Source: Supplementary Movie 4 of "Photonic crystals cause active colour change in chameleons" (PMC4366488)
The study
The authors ask how adult male panther chameleons (Furcifer pardalis) alter their skin colour during social encounters. They combine histology, electron microscopy, colour measurement from video, and optical modelling. They focus on iridophores, skin cells that contain transparent guanine nanocrystals.

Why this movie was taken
It is an ex vivo osmotic test. A fresh 2 mm biopsy from a white stripe of an adult male sits in a chamber where Ringer's solution (236 mOsm) is slowly replaced with four-times concentrated Ringer's (944 mOsm), a hypertonic treatment expected to draw water out of cells. No dye or fluorescent marker is mentioned; the colours are those recorded by a colour camera on a stereoscope. After a title card, the main view shows the skin surface; a small white box marks one cell, an iridophore according to the authors, enlarged 10 times in the inset. Playback is accelerated 30 times; no clock is visible in the frames supplied. Scale bar 200 µm.

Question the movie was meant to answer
Does raising the osmolarity of the medium affect the colour of the skin sample and of an individual cell, and if so, how?

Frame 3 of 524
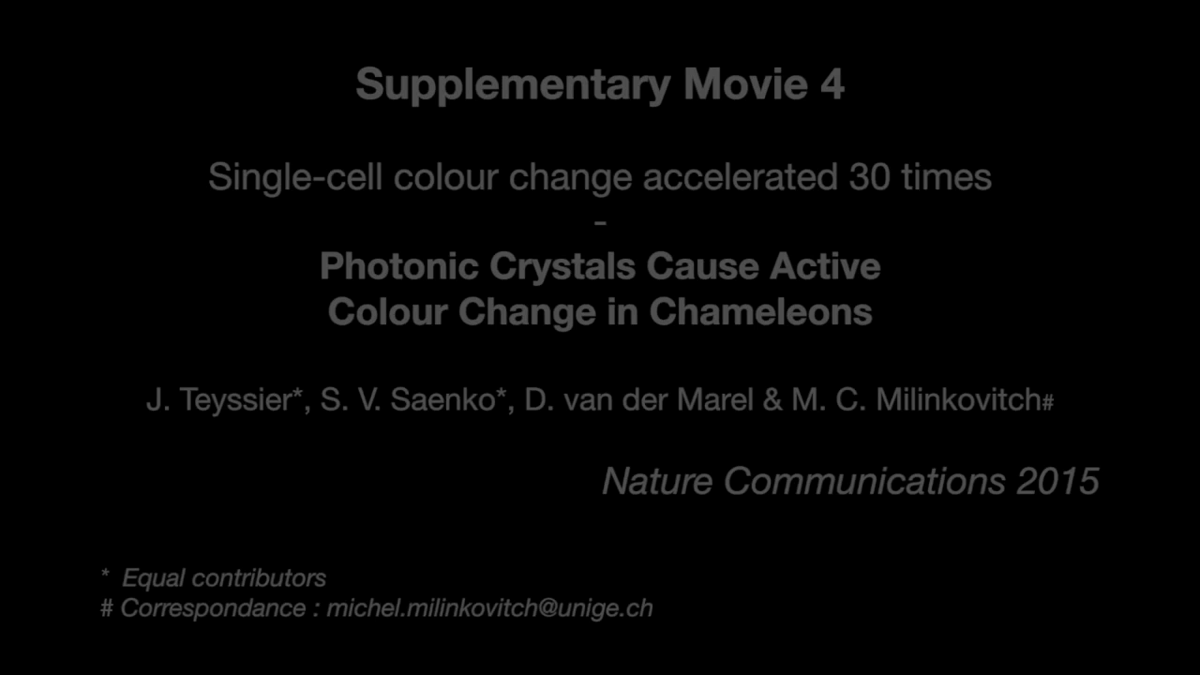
Panther chameleon skin makes colour with several cell types. In chameleons and other lizards, pigment-bearing xanthophores lie near the surface, iridophores beneath them, and melanophores deeper still, with processes that can carry melanin upward. Iridophores are packed with transparent guanine nanocrystals set in cytoplasm of lower refractive index. Where the crystals form a regular array, light scattered from successive layers interferes, so the cell reflects most strongly at wavelengths set by crystal spacing, crystal size and the refractive index between crystals. A living animal could therefore change colour by altering that geometry, by moving pigment, or both.

The experiment pushes on the geometry from outside. As the medium rises from 236 to 944 mOsm, water should leave the cells. If the cytoplasm between crystals shrinks, the lattice should tighten and reflection should shift toward shorter wavelengths. Loss of order would instead dull the colour, while melanin movement should darken the skin or change its background. Following a single iridophore helps separate a change within the cell from a whole-tissue average.

The tissue's starting state cannot yet be judged, because this frame holds only the title card. Its wording gives the authors' conclusion, photonic crystals driving colour change, which the coming frames must support on their own.

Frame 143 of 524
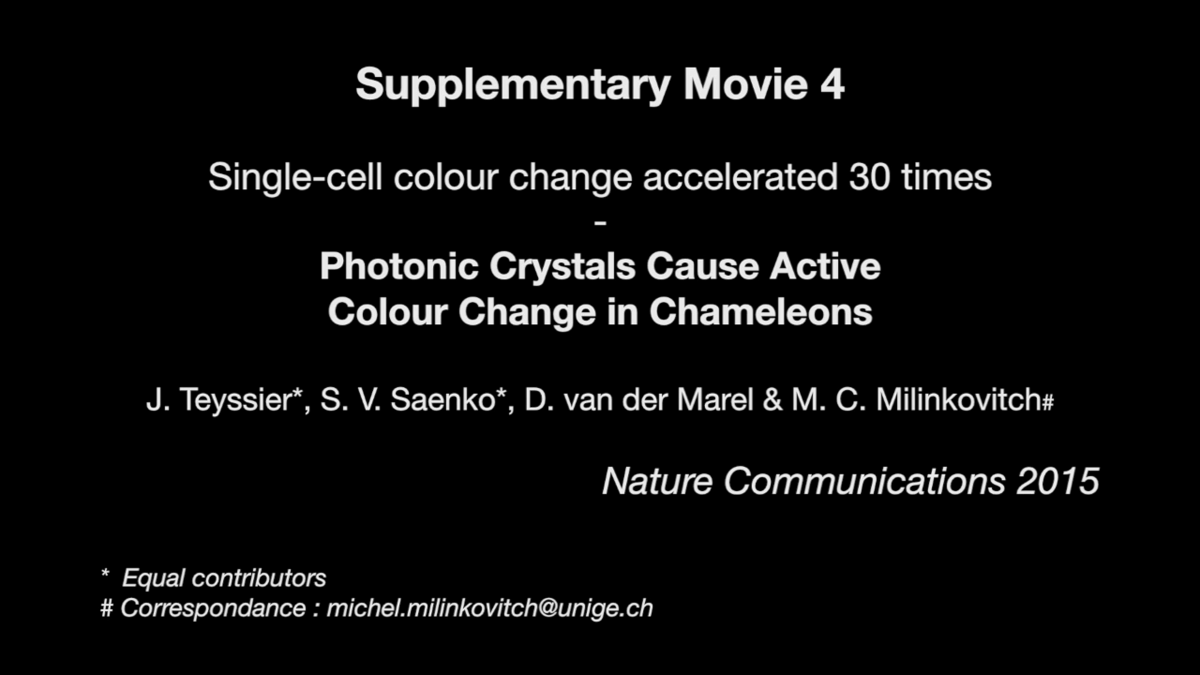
The skin has not yet come into view, so this interval says nothing about how its iridophores respond to osmolarity; the title card is still showing, and these frames count for no experimental time. The starting colour of the biopsy and of the chosen cell remains unknown.

The card does state the 30-fold acceleration, which matters for the biology to come: each second of playback will stand for half a minute of tissue time. A change spread over several seconds of movie would therefore take minutes, a plausible pace for solution exchange, diffusion of salt into a 2 mm piece of skin and water loss from its cells. Because the medium is replaced slowly, that pace would probably reflect delivery of the solution at least as much as any limit set by the iridophore, and should not be read as the speed of colour change in a living male.

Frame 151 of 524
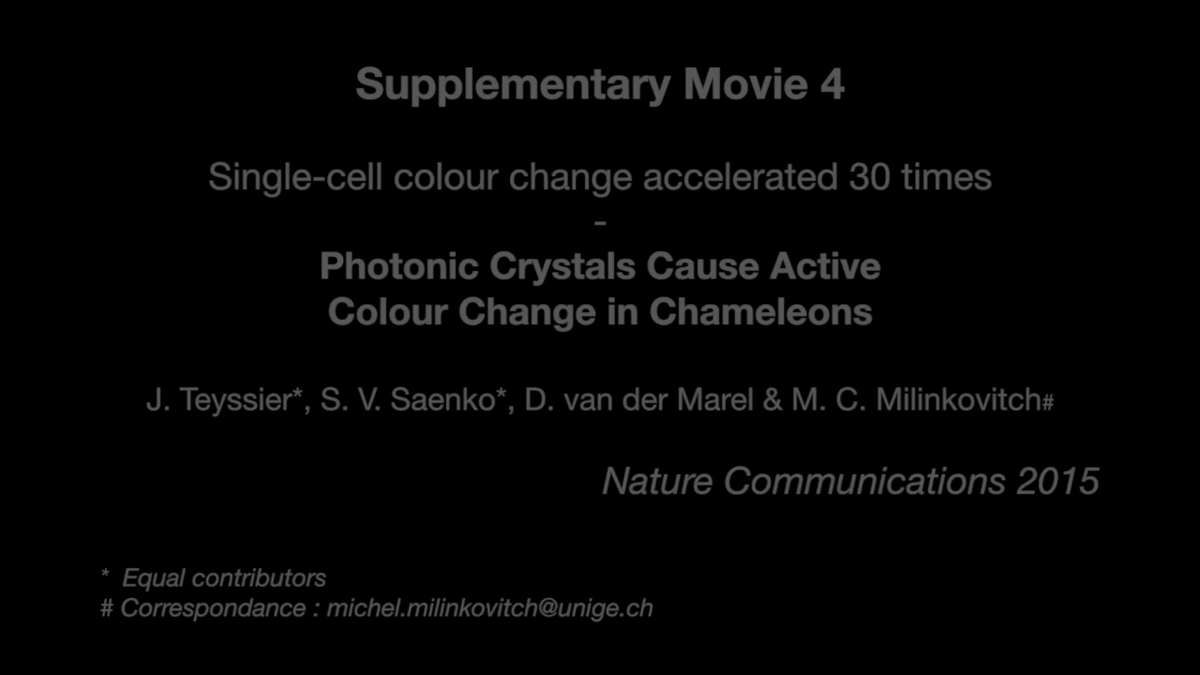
The skin is still out of view, so nothing can be said about its iridophores over this interval; the title card is only fading out, and that dimming is an editing transition with no bearing on the tissue's reflectance.

When the biopsy appears, its first colour will serve as the baseline, although the frames carry no osmolarity readout and cannot confirm that the tissue is still in 236 mOsm Ringer's at that point. Because the sample comes from a white stripe, its iridophores probably reflect broadly or as a mixture of differently tuned cells, so neighbouring cells may start with different hues that average to white by eye. If dehydration tightens their lattices, each cell should move toward shorter wavelengths from its own starting point, whereas a common darkening would point more toward melanin or lost crystal order.

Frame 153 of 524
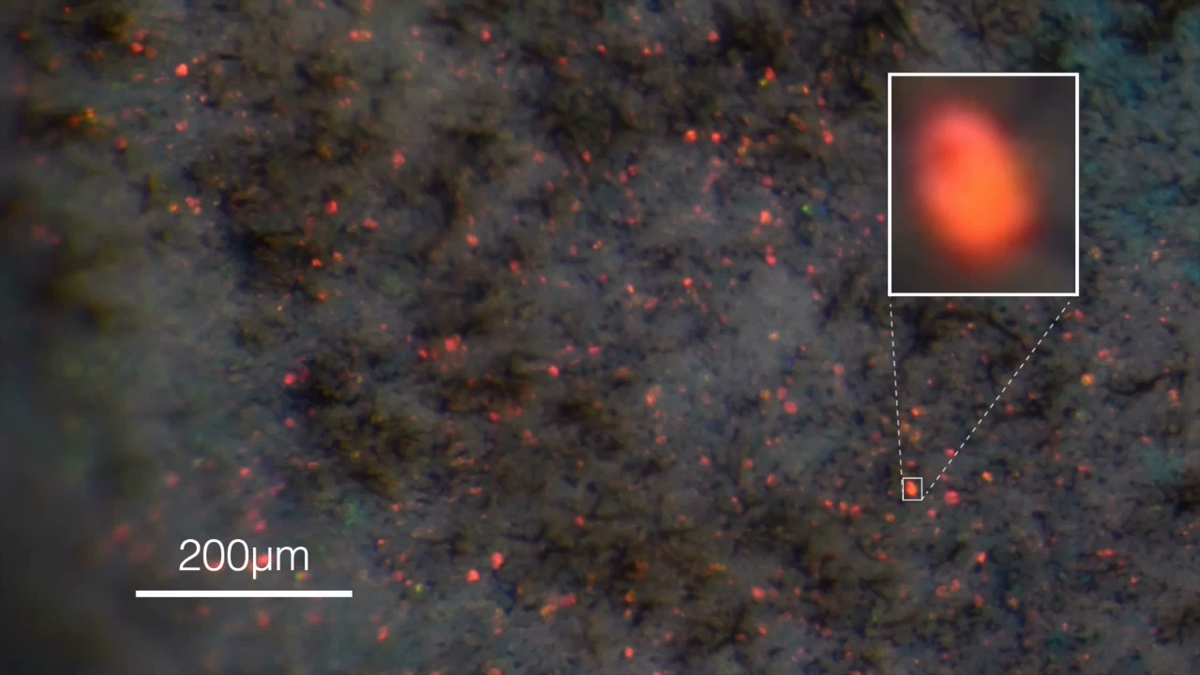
The skin is now in view, and most of its bright cells return long wavelengths. The selected iridophore, about 10 by 15 µm, reflects red-orange, so if guanine crystals produce this colour, their lattice is probably widely spaced at this point. One end is redder than the other, perhaps because crystal spacing or tilt varies within the cell. Most bright neighbours are red to orange and only a few are green or blue, so the even mixture of hues I suggested for a white stripe is not what appears here; the pale grey tissue between them may supply much of the whiteness.

Dark, branching patches among these cells are probably melanophores and their processes, a reference for any later melanin movement.

This is a starting state only, as no tissue change can be measured yet. Red pigment could also give this colour, but pigment alone would not be expected to sweep toward shorter wavelengths as water leaves, whereas a tightening lattice should.

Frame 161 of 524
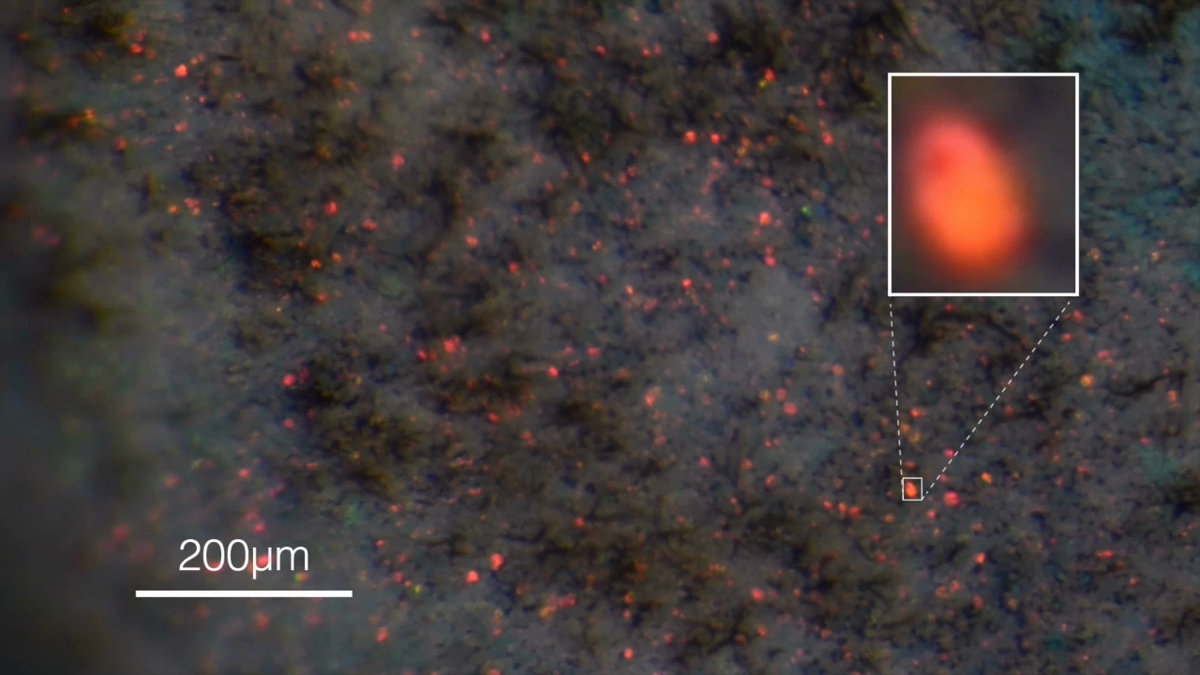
The iridophores have not yet changed colour. The selected cell still reflects red-orange and keeps its redder end, its neighbours are still mostly red to orange, and the few green and blue ones keep their hues. If a guanine lattice sets these colours, its spacing and the refractive index between crystals have probably stayed nearly constant.

The interval covers only around ten seconds of tissue time, assuming ordinary video playback, so concentrated Ringer's may not have arrived, or too little water may have left to shift the reflected wavelength. The selected cell is displaced by about 1 µm without shrinking, and the skin around it moves by the same amount, so the biopsy is carrying it and this is not a volume response.

The dark branches of the presumed melanophores also hold their pattern, so there is no sign of melanin spreading or withdrawing. This stability makes a usable baseline: a later shift much larger than this would not be ordinary flicker.

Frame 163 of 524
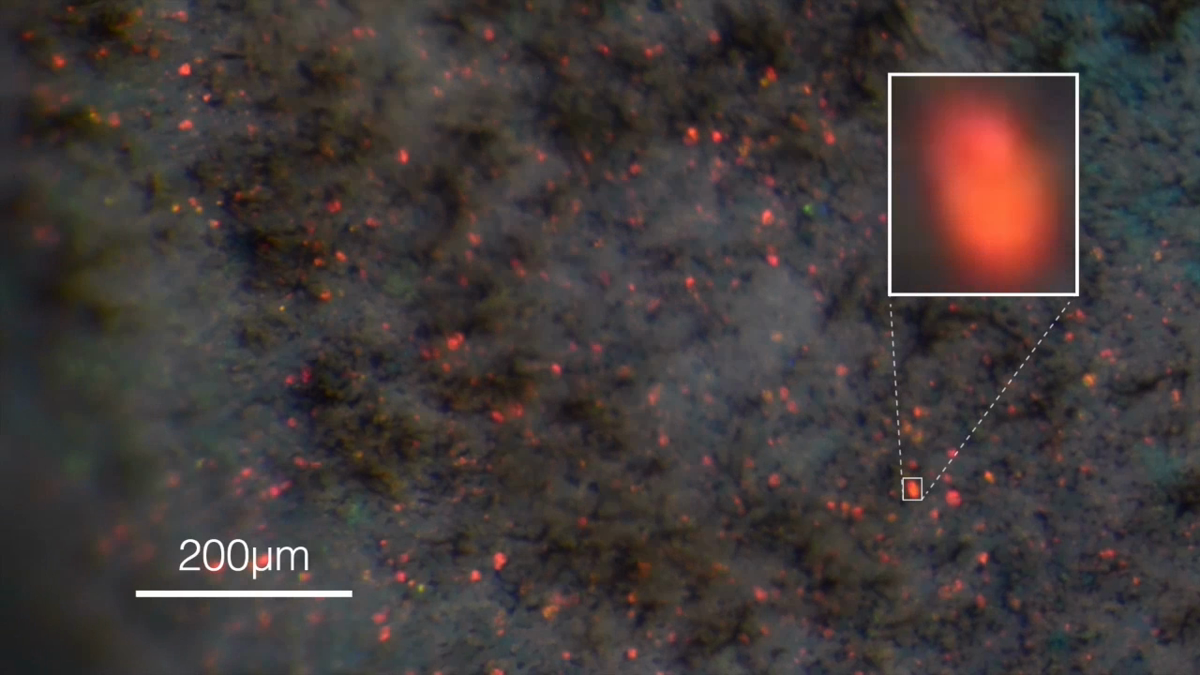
The biopsy is moving, but its iridophores have not begun the expected shift toward shorter wavelengths. The selected cell slides about 2 µm along with its neighbours, so the tissue is carrying it. Cells on the far side of the biopsy move somewhat farther, perhaps 4 µm, so the skin may be deforming or tilting slightly as well as drifting. Early water loss could pull tissue this way, but so could flow of the incoming solution, and roughly two seconds of tissue time cannot separate them.

The selected cell stays red-orange and its orange end turns, if anything, slightly redder, opposite to what a tightening guanine lattice should do. Its outline also softens and looks longer, so a small change in tilt or focus probably explains both, without swelling or a real change in crystal spacing. Its neighbours keep their hues, including the green and blue pair, and the presumed melanophores keep their branching pattern.

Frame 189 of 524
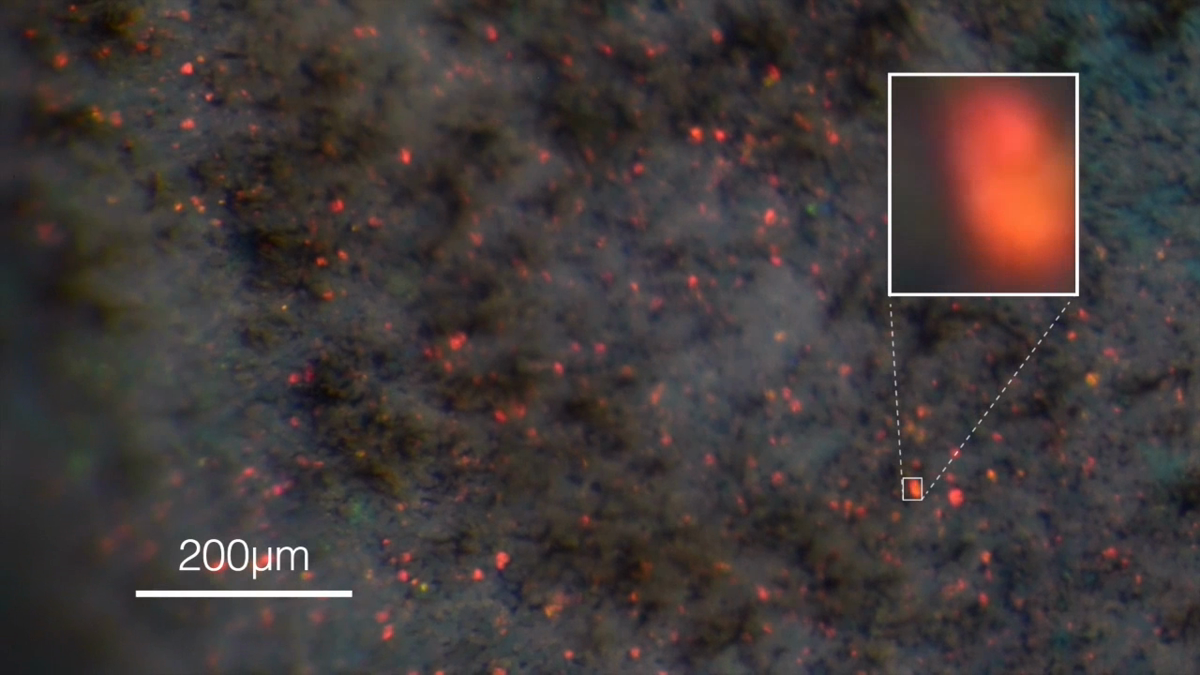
The iridophores still hold their long-wavelength reflection about half a minute of tissue time later, so any water loss has not yet clearly retuned their guanine lattices. The selected cell's orange end becomes marginally more orange and a faint yellowish flank appears, while the opposite end stays red. This is the direction a tightening lattice would give, but the change is slight. It also largely undoes the reddening I noted last time, so tilt or focus remains the likelier cause. Most neighbours stay red to orange, without the broad shift expected if concentrated Ringer's were already acting across the tissue.

The selected cell shifts back and forth and ends about 2 µm to one side, carried with nearby cells. Its outline is longer and softer, and the surrounding skin has lost fine detail too, so the biopsy is probably sitting slightly out of focus; neither swelling nor shrinkage can be read, especially as one flank now reaches the edge of the enlarged window. Its red and orange parts separate more distinctly, perhaps two crystal domains, though two adjoining cells cannot be excluded. The presumed melanophores show no melanin redistribution.

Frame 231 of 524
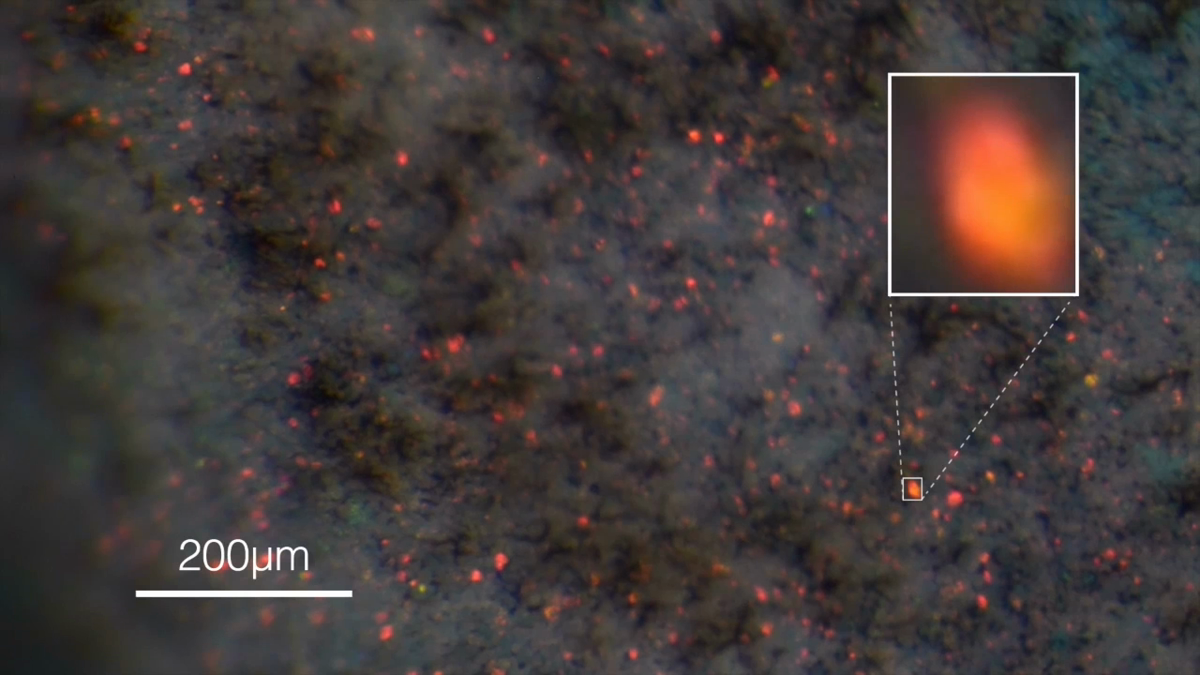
The selected iridophore now shows its first convincing shift toward shorter wavelengths. Its red end turns red-orange and its orange end turns yellow-orange, with a yellower flank. The change builds through the whole interval, about 50 seconds of tissue time, with small reversals on the way, and it exceeds the earlier flicker. Both ends move in the same direction while the redder end stays redder, as expected if each part of the guanine lattice tightens from its own starting spacing. Water leaving the cell is the probable cause.

The response is uneven across the skin. One nearby orange cell becomes yellower and a few red cells look more orange, but most remain red. Concentrated Ringer's may be reaching cells at different times, or their lattices may differ in sensitivity.

The cell also drifts back by 1–2 µm and looks slightly shorter, so tilt or focus could contribute and shrinkage cannot be measured. The presumed melanophores keep their pattern, so melanin movement does not explain the change. The slight shift I attributed mainly to tilt or focus at frame 189 may have been its start.

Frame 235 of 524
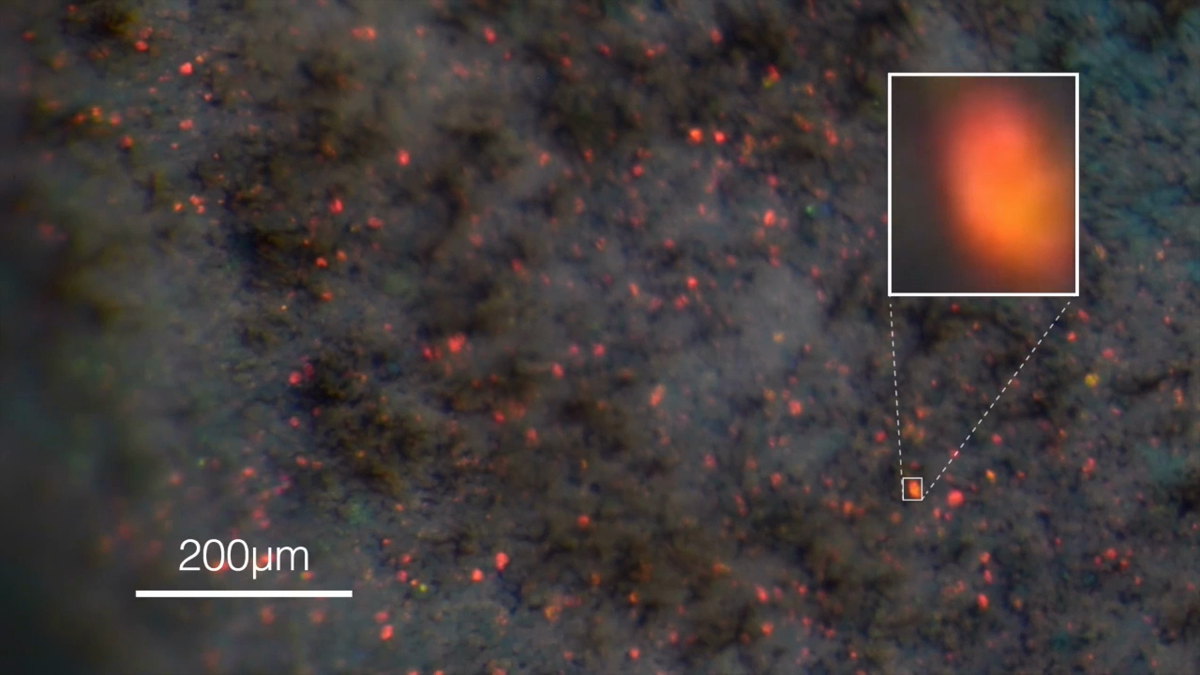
The selected iridophore keeps most of the yellow shift it had reached and takes no further step. Its redder end stays red-orange and its opposite end is still yellow-orange, though the hue slips back by about a fifth of the recent gain as the outline softens and lengthens again. The spacing of its guanine lattice probably changed little over these four to five seconds of tissue time, and focus is the likelier source of so small a reversal. That would fit water leaving slowly as the concentrated Ringer's is exchanged, though so short an interval cannot distinguish a slow continuing shift from a pause. Because most of the gain survives, the recent change looks less like momentary flicker.

The cell and its neighbours move together by about 1 µm, so the biopsy is carrying them. The cell's flank is again cut off by the enlarged window and its outline varies with focus, so neither shows shrinkage.

Nearby cells keep their hues, including the green and blue pair and the many still-red cells, so the response remains uneven. The presumed melanophores show no melanin redistribution.

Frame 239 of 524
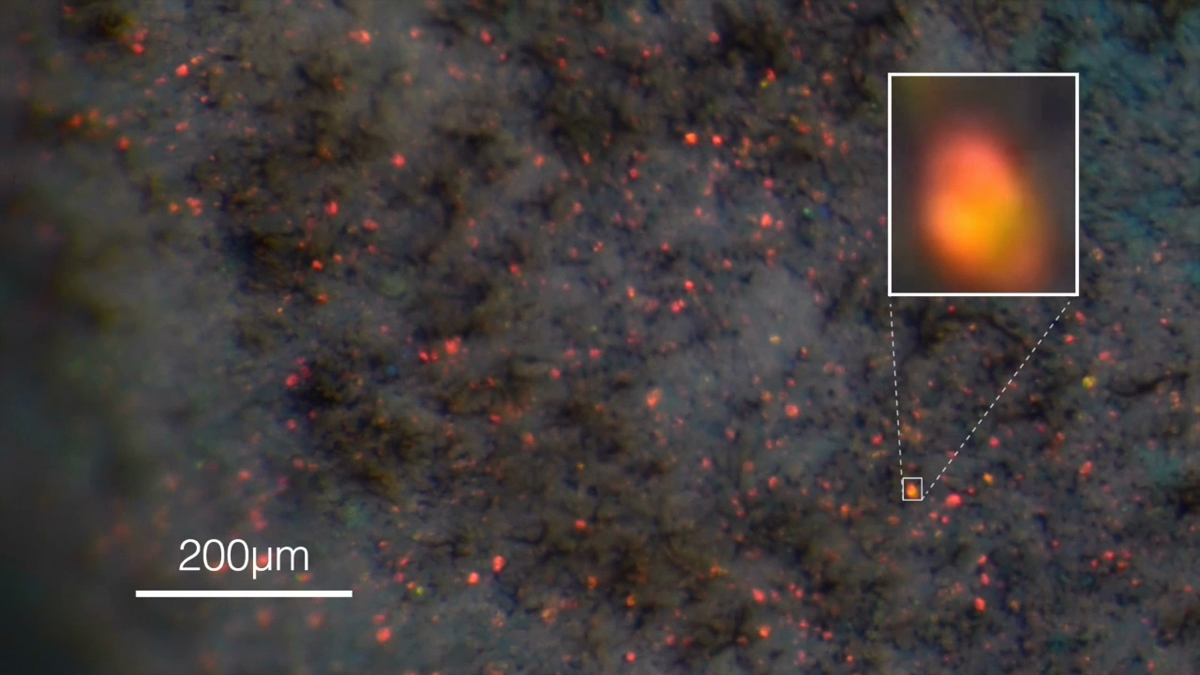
The whole selected iridophore steps abruptly toward shorter wavelengths. Its yellower end goes from orange to a clearer yellow-orange with an olive-yellow flank, and the opposite end moves from red toward orange while staying the redder of the two. If part of this is a real retuning, water loss is probably tightening the guanine lattice throughout the cell, with one region starting from a closer spacing.

However, the step takes only about four to five seconds of tissue time, several times faster than the shift before it, and coincides with a 3–4 µm slide of the cell and its neighbours that returns the biopsy most of the way to where it lay before frame 163. Fine detail across the skin sharpens at the same moment, so better focus and altered tilt probably account for part of the colour gain, and for the shorter, more compact outline; neither shows cell shrinkage. The opposite slide at frame 163 reddened the cell less than half as much, so some real shift is likely.

The flank, cut off before, is now in view, and the clearer boundary supports separate crystal domains or two adjoining cells. Most neighbours stay red and the dark branches keep their pattern, so the tissue-wide response remains weak, with no sign of melanin movement.

